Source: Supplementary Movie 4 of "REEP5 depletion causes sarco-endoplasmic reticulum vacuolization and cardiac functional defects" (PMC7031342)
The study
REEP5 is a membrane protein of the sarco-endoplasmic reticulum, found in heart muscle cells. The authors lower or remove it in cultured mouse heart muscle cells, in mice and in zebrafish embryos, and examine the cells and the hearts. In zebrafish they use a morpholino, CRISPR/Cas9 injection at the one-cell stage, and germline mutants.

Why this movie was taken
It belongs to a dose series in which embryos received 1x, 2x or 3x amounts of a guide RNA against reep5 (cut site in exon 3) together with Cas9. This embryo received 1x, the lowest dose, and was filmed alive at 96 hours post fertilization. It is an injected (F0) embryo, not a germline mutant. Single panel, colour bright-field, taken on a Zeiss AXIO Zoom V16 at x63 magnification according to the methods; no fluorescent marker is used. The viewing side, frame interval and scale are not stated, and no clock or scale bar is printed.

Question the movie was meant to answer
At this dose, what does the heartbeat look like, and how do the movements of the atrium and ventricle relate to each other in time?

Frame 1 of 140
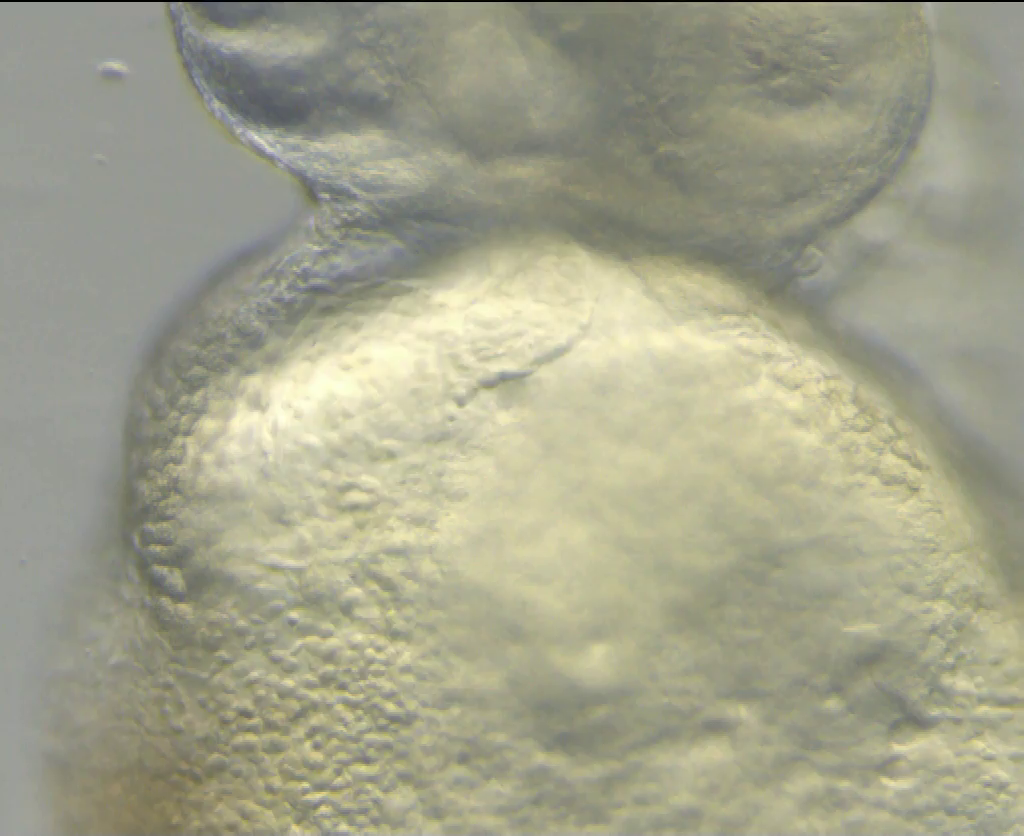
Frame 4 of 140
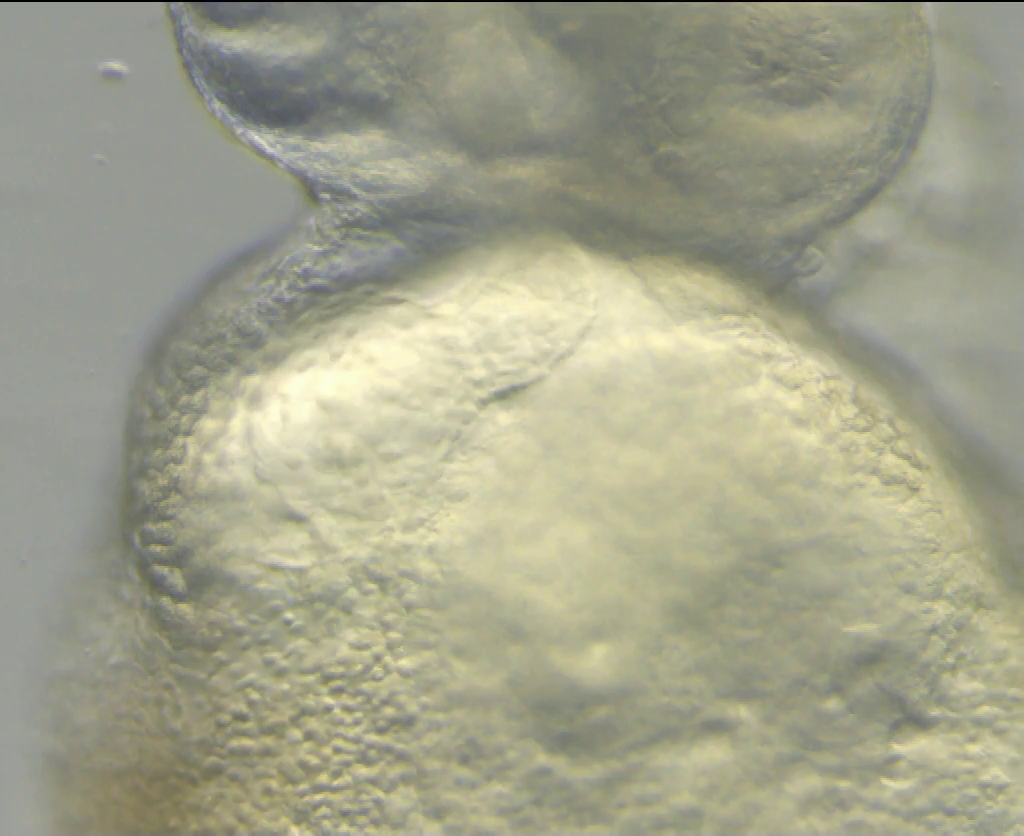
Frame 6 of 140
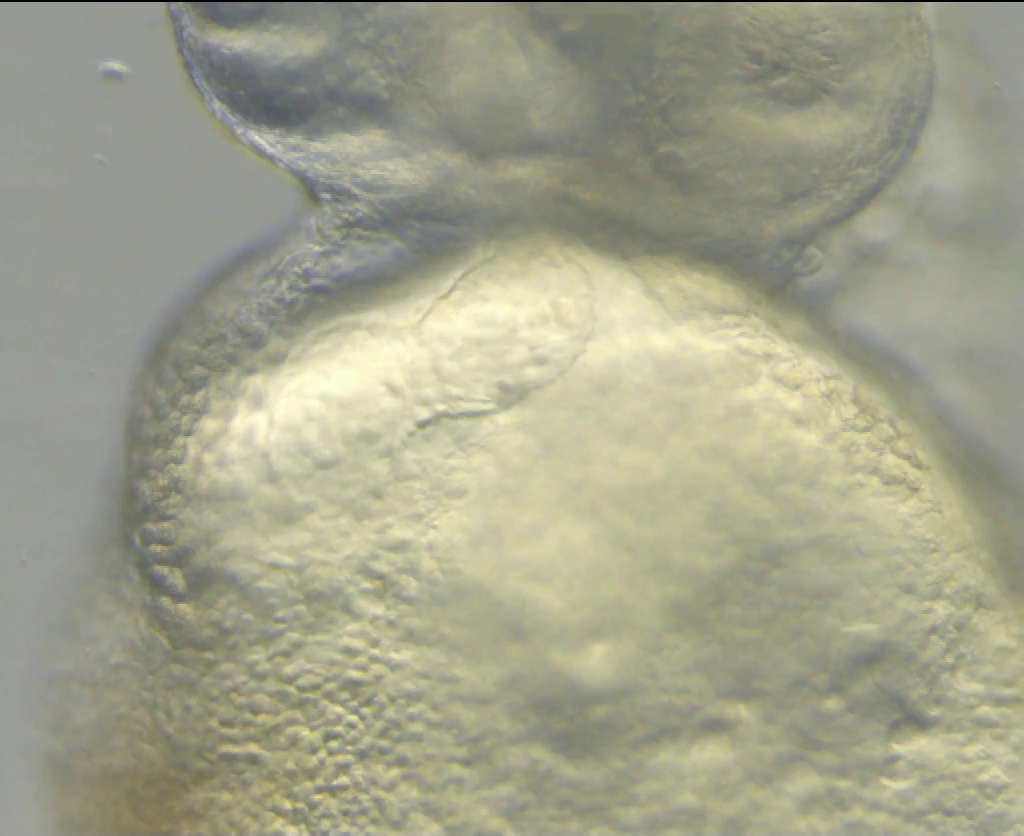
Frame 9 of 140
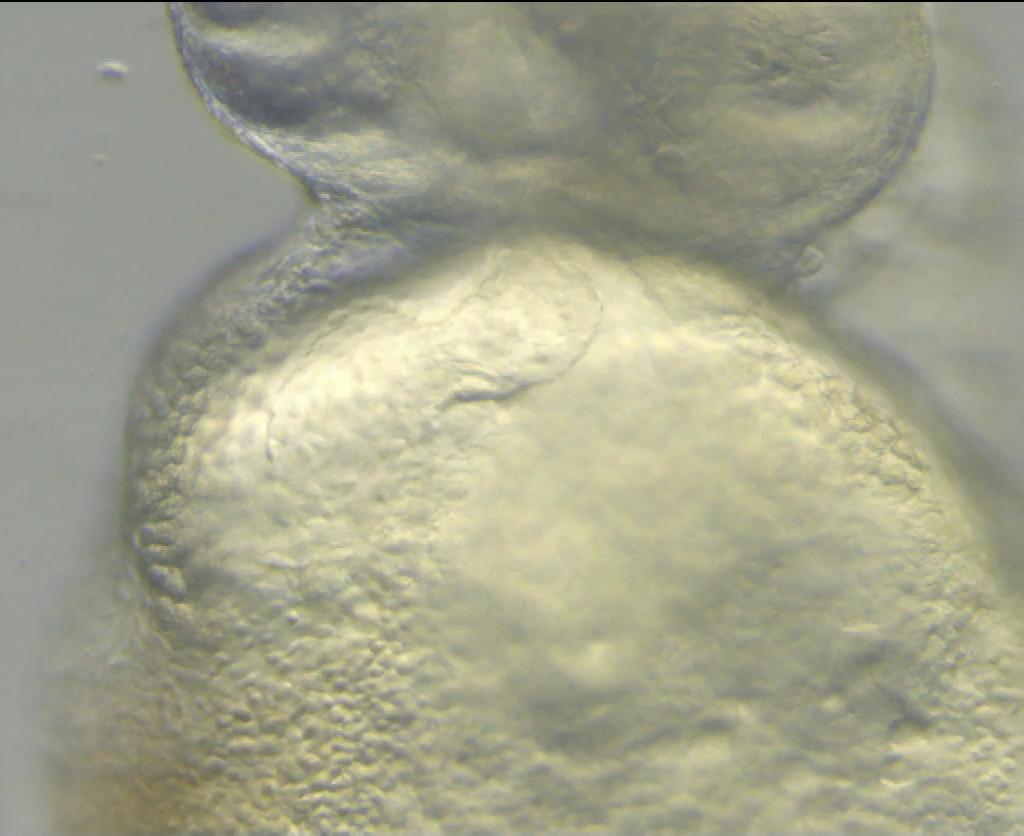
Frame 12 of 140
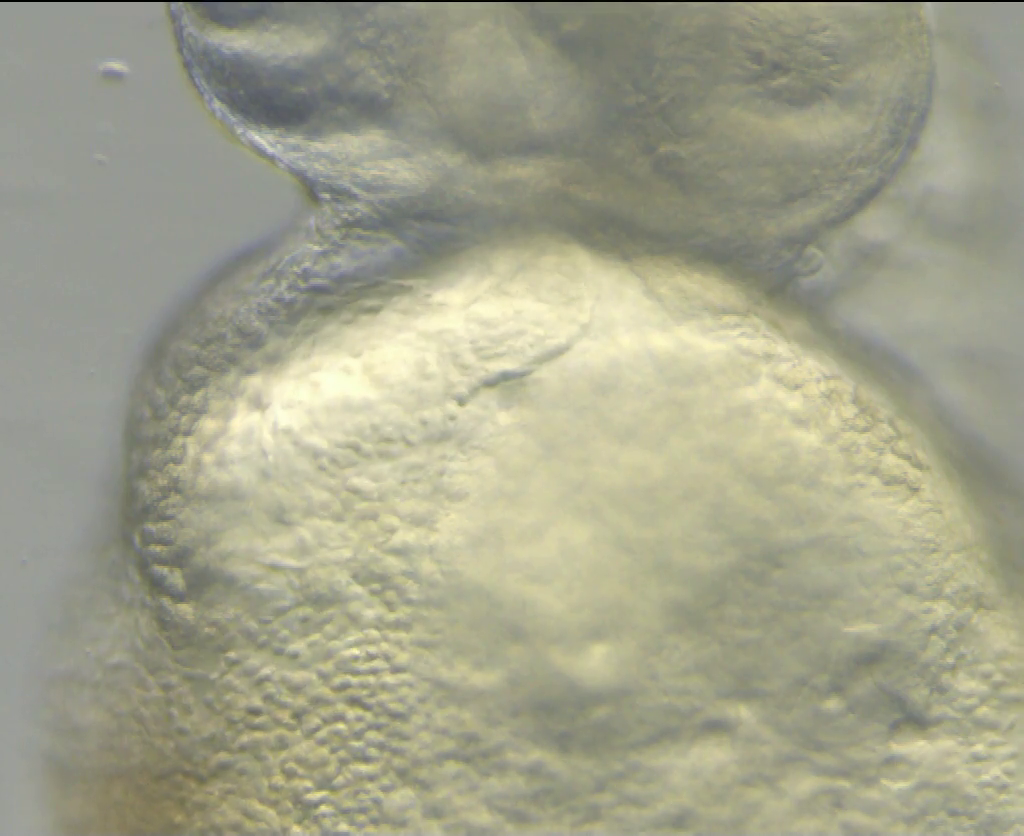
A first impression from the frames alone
Venous blood reverses with every beat and barely advances along the sampled line. Seen: on the kymograph the pool's bands make one dome per beat, rising toward the heart while the ventricle narrows and dropping abruptly when the atrium contracts. Several bands, especially in about the last 40 frames, return to nearly the same level over several beats, so net advance on this line looks smaller than the half cell per beat estimated earlier for much of the pool. Known: in a healthy four-day embryo venous return pulsates but has clear forward flow, and backflow at the inflow is limited. Inference: much of the atrial stroke may go back into the vein, through a dilated or poorly closing inflow, high ventricular filling pressure, or weak forward pumping. A regular rhythm would then hide a large loss of output.

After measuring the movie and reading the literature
Blood returning to the heart sloshes backward each beat
In one low-dose reep5-targeted zebrafish embryo described as having a regular heartbeat, blood cells in the side of the pool waiting to enter the heart moved backward about 70% as far as forward on each of 12 beats measured, yet still crept toward the heart.

What cannot be said comes first. No sham embryo can be measured in this view: both control heart movies hold each image for several frames and undersample the beat. Cells could not be followed through the inflow neck, and volumes cannot be computed. Cause and lost output are therefore untested.

What is seen is solid but narrow. The legend calls this heartbeat regular and synchronous, and the period is a steady 10.75 frames. In the left part of the blood-cell pool, cells moved back as well as forward on 12 of 12 whole beats at 3 of 3 well-tracked sites, with back/forward ratios of 0.68-0.73. Across 20 left-pool sites the ratio is 0.53-0.85 and all 20 gain ground. Yolk, skin and head hardly move, known shifts are recovered to about 0.3 pixel, and the fastest backward steps match unambiguously. The backward rush peaks as the ventricle nears its largest size; forward flow peaks as it begins to narrow. In the central pool, where matching is poor, 5 of 45 sites gave ratios above one, and no claim is made there.

'Barely advances' needs correction. The reader's line cuts across a mostly sideways flow. Along the true direction, the three sites gain 7-8 pixels a beat, and the last four beats are no worse. At the lower end of the line the gain is only about 4 pixels, so the reader was partly right there. An earlier claim that the gain doubles late is withdrawn.

The likeliest reading is reflux at atrial contraction into a swollen venous pool. A slack reservoir pushed by the atrial wall would look similar, and the ratio rising away from the heart leaves that open.

Evidence that this is peculiar to reep5 targeting is weak. In the germline mutant of Movie 9, 4 of 5 outer patches are mostly forward, one is not, and the pooled, poorly tracked median is 0.69, the same as here. In the 1x trunk of Movie 7 cells pulse forward without reversing at 3 of 3 sites.

The passages found and Fig. 7 cover chamber area, rate, dyssynchrony and trunk circulation, not inflow reversal; Fig. 8 was not opened. Reversing flow is known in normal young zebrafish hearts at the AV canal (PMC2773122) and, in adults lacking atria, into the sinus venosus (PMC10485058). What is new is only a measured excursion ratio in one F0 embryo. High-speed imaging of sham and 1x siblings in this view would decide.

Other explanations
1) Slack venous reservoir displaced by the atrial wall with little true reflux: fits coherent motion and the growing ratio. About 25%; may coexist.
2) Normal reversal at the four-day inflow, enlarged by a slow, wide pool: about 20%, not excluded. No usable control. Movie 9, a germline mutant described as normal, is mixed: of 5 outer patches, 4 give ratio 0.08-0.32 and 1 gives 0.76; over all 40 patches the median is 0.69, equal to the main movie, though axes there are inconsistent and many matches are near tissue motion. That pooled figure counts against a clear 1x-specific difference.
3) Tissue motion, aliasing or duplicated frames: rejected at the three sites, under 2%.
4) Line geometry making advance look absent: explains part of 'barely advances'.
5) Failed forward pumping: not supported; net forward at 20/20 left-pool sites, and 0 backward steps in 65 at 3/3 1x trunk sites. Whether that is the same embryo is not stated, and the legend calls its circulation reduced.

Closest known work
Nearest opened: PMC2773122 (passages read). Zebrafish hearts show reversing flow each cycle; retrograde fraction about 35% in controls at 48 hpf, largest at the AV canal, at times visible in atrium. Same: beat-locked reversal in embryos, including normal ones. Differs: AV canal, earlier stage, no venous pool.
PMC10485058 (passages read). Adult nr2f1a mutants without atria show retrograde flow into the sinus venosus, never seen in wild type. Differs: adult, no atrium, ultrasound.
PMC6831700 (abstract only). Larval valve damage raises retrograde fraction at the AV canal.
Left as new: a measured back/forward excursion in the venous pool of one reep5 F0 embryo. Searches in checks showed no such measurement, but they matched words in titles and abstracts only.

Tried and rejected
Central pool and inflow neck: poor matching, no claim; 5 of 45 sites there gave ratio >1. Lag-43 matching: few matches, conflicting values between sites. Half-movie comparison: withdrawn, halves are not whole beats. Control vein kymographs: undersampled. Movie 9 pooled median 0.69 over 40 patches: unreliable but reported because it goes against a difference. Movie 9 outer patches re-tested at six sites: backward frames 17-31% or lower (14-31%) at NCC >0.5 and 2-20% at NCC >0.85, so the answer depends on the threshold. Movie 7 control vessel: one ambiguous site, no comparison. Movies 3, 6, 8, 10 not opened.

